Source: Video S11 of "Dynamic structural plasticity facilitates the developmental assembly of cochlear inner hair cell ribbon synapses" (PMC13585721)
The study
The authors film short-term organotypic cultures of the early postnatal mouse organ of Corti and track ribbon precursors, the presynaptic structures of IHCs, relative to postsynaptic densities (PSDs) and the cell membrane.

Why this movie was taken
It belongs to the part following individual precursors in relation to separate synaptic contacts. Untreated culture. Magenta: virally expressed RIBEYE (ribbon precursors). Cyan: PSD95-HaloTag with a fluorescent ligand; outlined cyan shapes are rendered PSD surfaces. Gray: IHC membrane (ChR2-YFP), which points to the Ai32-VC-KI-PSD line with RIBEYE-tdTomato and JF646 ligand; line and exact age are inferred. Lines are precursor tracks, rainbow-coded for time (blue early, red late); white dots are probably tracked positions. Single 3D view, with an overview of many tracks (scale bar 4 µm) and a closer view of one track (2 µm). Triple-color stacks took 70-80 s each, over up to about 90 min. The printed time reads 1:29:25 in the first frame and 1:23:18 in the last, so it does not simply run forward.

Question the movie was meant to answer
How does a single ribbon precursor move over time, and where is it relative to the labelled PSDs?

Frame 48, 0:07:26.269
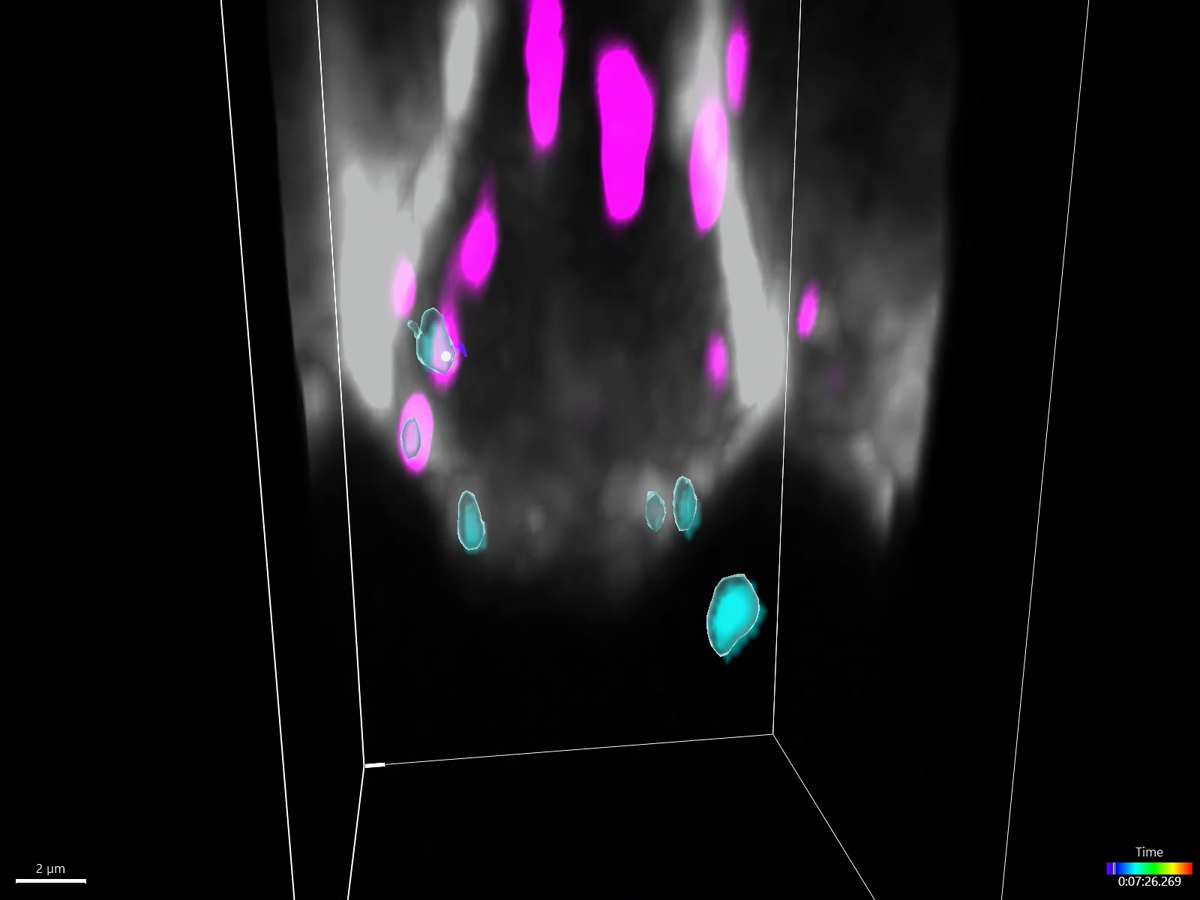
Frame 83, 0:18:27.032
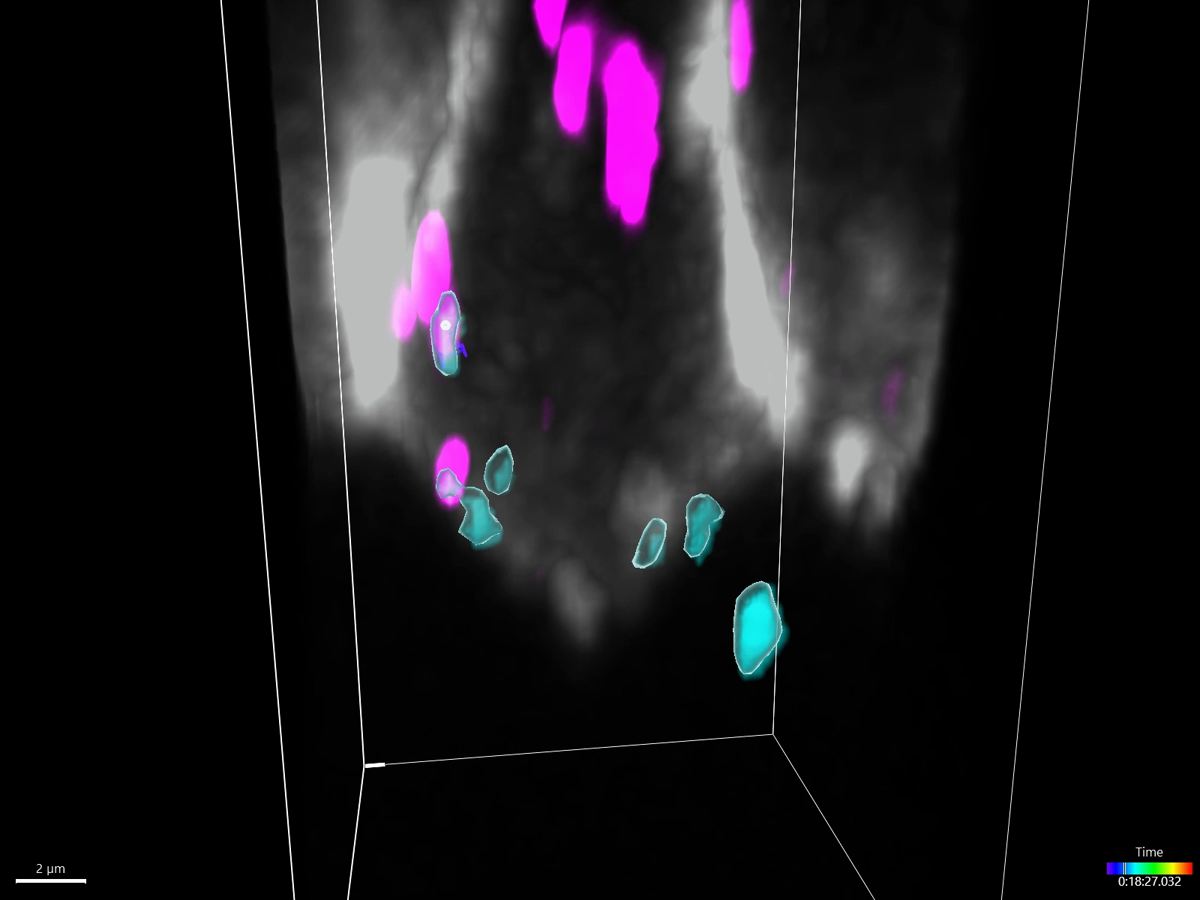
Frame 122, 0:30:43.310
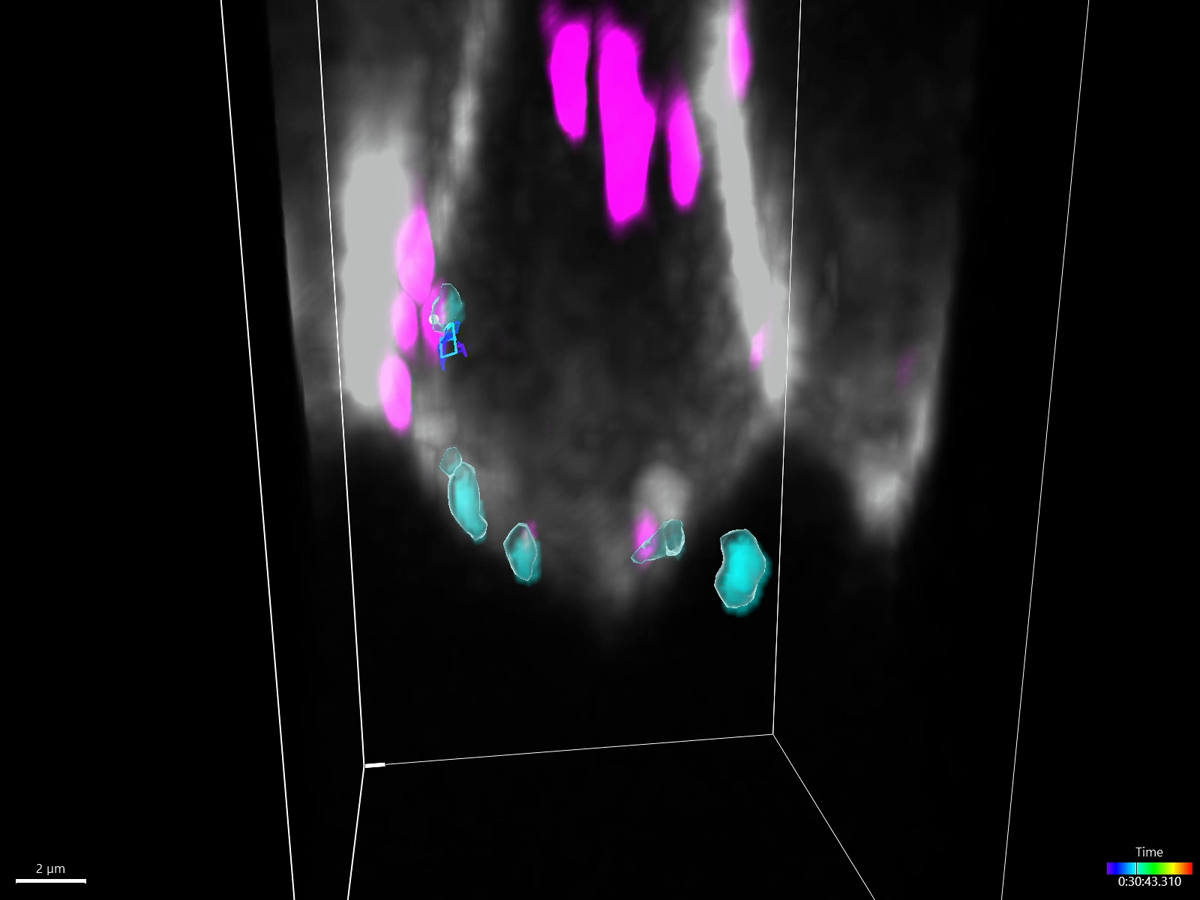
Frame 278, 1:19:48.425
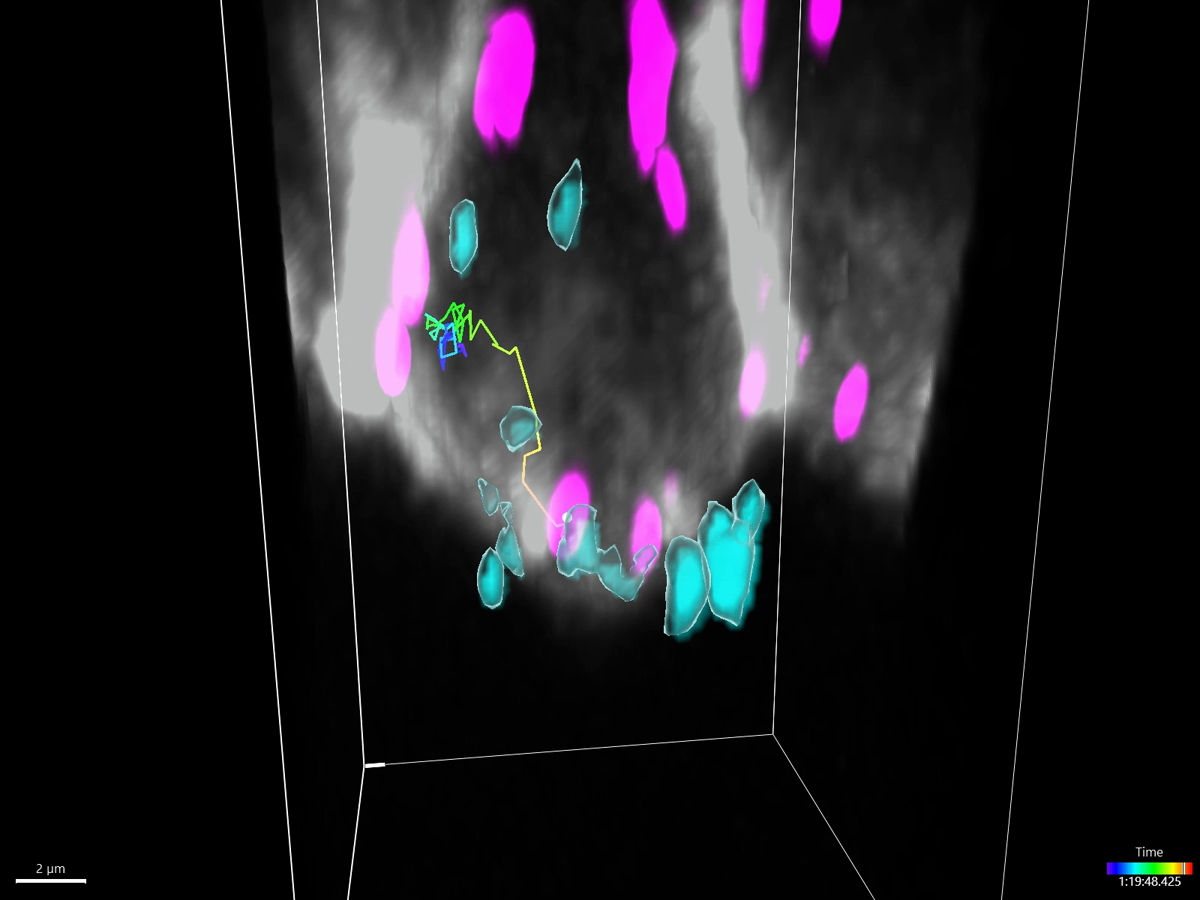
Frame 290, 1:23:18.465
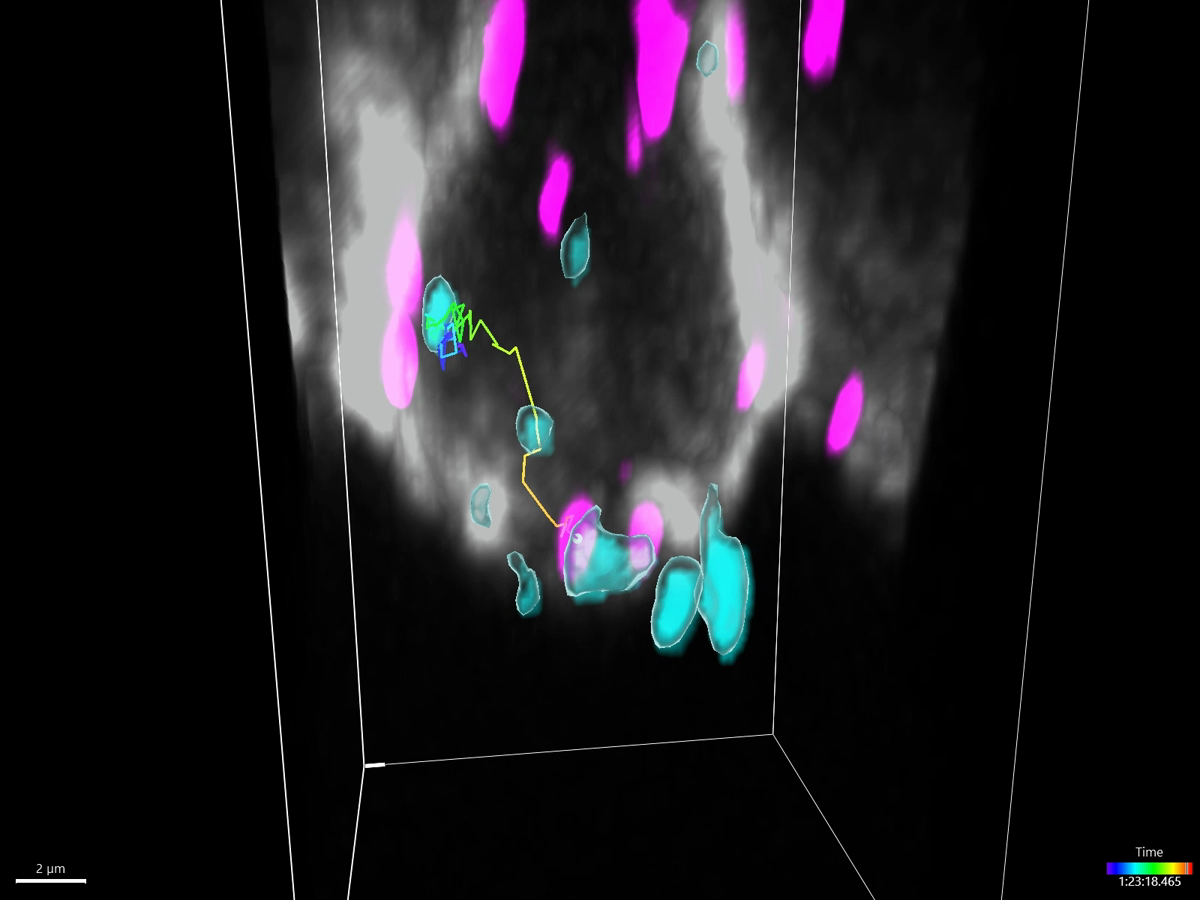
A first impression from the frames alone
One precursor leaves a PSD it stayed near for about an hour and relocates to a different PSD. Seen: the precursor overlaps or abuts the flank PSD from 0:00 to about 1:02, separates at about 1:03, hovers until 1:07, descends roughly 5 µm, and overlaps a basal PSD from about 1:16 to 1:23. Inference: association with a contact may be reversible in development, so a precursor near a PSD may not be committed to it. Exchange between contacts could help set how much ribbon each synapse gets. Neither docking nor a motor is visible.

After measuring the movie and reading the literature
Ribbon precursor moves from one synapse to another
In one young mouse hearing cell, a building block of a synapse stays beside one nerve contact for about an hour, leaves, and moves 5-6 µm in the image to rest beside another contact; the authors made this movie to show that event and already report it.

Two tests the claim needs could not be run: the movie gives no depth, so distance to a PSD is only projected, and it has no docking marker. What follows is one precursor in one cell.

Inner hair cells assemble each synapse around a ribbon built from mobile precursors. The first reader saw one precursor stay beside a flank PSD for about an hour, leave, and end beside a basal PSD, and inferred that contact in development may be reversible.

The movement is there. A rendered PSD surface lies on or against the precursor in essentially every stack to about 1:02. The automatic measure gives 84% of stacks within 0.5 µm, against about 34% for random nearby points; the values above 2 µm are mask failures. The precursor hovers close to flank surfaces until about 1:07, then crosses 5-6 µm of cytosol, and lies within 0.5 µm of a basal surface in the last 6 of 6 stacks. The 2.1 µm step exceeds the Methods' automatic link limit, but in 10 of 10 stacks around it the unrendered twin shows only one large body in the open cytosol.

Engagement is less secure than movement. At the basal rim 52-97% of random points also lie within 0.5 µm of a surface, and arrival steps are no smaller than earlier jitter. In the unrendered movie a raw PSD patch is near the precursor in 80% of stacks in the first half hour, but 23% from 30 to 62 min and 1 of 8 at the base, partly because the test misses cyan hidden under the ribbon. The separation at 1:03 is soft; it is unmistakable at 1:08.

S10, another preparation, shows a small body drifting about 1.2 µm from a large ribbon and joining a lower one, though its second PSD is not clear in my measure. S6 shows no transfer; S2 could not be scored.

The finding is already published. This movie's legend describes the event; Results 3.6 calls it intersynaptic exchange, at about 25% of traced sites and over 0.56-7.35 µm; the discussion draws the same conclusion. The group's earlier work had proposed it.

I judge the movement confirmed and the interpretation partly supported: leaving a contact is seen once; docking, cause and effect on ribbon supply are untested here. Nothing in the claim is left as new.

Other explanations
1. Mislink at the 2.1 µm step (0.03). For: exceeds the stated 1.5 µm automatic limit, so probably joined by hand (inference). Against: a single candidate body in 10 of 10 stacks, similar area.
2. Near the flank PSD but never docked (0.1). For: no depth; raw PSD signal intermittent after 30 min. Against: an hour of confined motion; authors' 500 nm 3D criterion.
3. Arrival is chance overlap without engagement (0.2). For: 52-97% of random basal points are within 0.5 µm; arrival steps match ordinary jitter; about 6 minutes filmed. Against: 6 of 6 stacks near a basal surface, authors' 3D selection.
4. Flank PSD weakened, moved or broke up first (0.3; compatible with the main account). For: signal low at 56.8-58.1 min; a cyan patch lies lower along the path at 70-73 min. Against: the signal fluctuates throughout and bleach correction was applied; my box sums were too variable to show movement.
5. Whole-cell drift (0.01). Against: while the precursor moves from (482,312) to (521,482), the resident basal ribbon moves only from (611,566) to (623,574) px.

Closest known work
Nearest: PMC13585721, the source (opened): same movie, same event, same conclusion, with counts. Nothing in the first reader's claim is left as new.
PMC11042220 (opened at passages): same group; live precursor fusion and fission in mouse IHCs; speculates that detached ribbons are trafficked to adjacent AZs. Differs: no two-contact transfer in the passages read.
PMC12286606 (opened at passages): zebrafish precursors move on microtubules; the discussion cites detachment and fusion to nearby AZs in mouse. Differs: no postsynaptic marker in the live images.
PMC10998851 (opened at passages): ribbon movement after noise or kainate suggests unanchoring. Differs: damage, no contact-to-contact transfer.
PMC6520400 (opened at passages): retinal ribbons more stable beside PSD95. Differs: gain and loss, not relocation.

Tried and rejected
Mislink: rejected, one candidate body in 10 of 10 stacks. Drift: rejected, resident basal ribbon moves little. Repeated frames: stacks counted, not file frames. A 1.84 µm step at 54.3 min is my detector's error at frame 193 and is not used. Seven large distances were mask failures. Four dot positions (frames 221, 279, 283, 291) were corrected by hand after the sheet in a check. Cyan box sums too variable to follow the flank PSD. Two dot-detection attempts failed. S2 could not be scored for transfers.

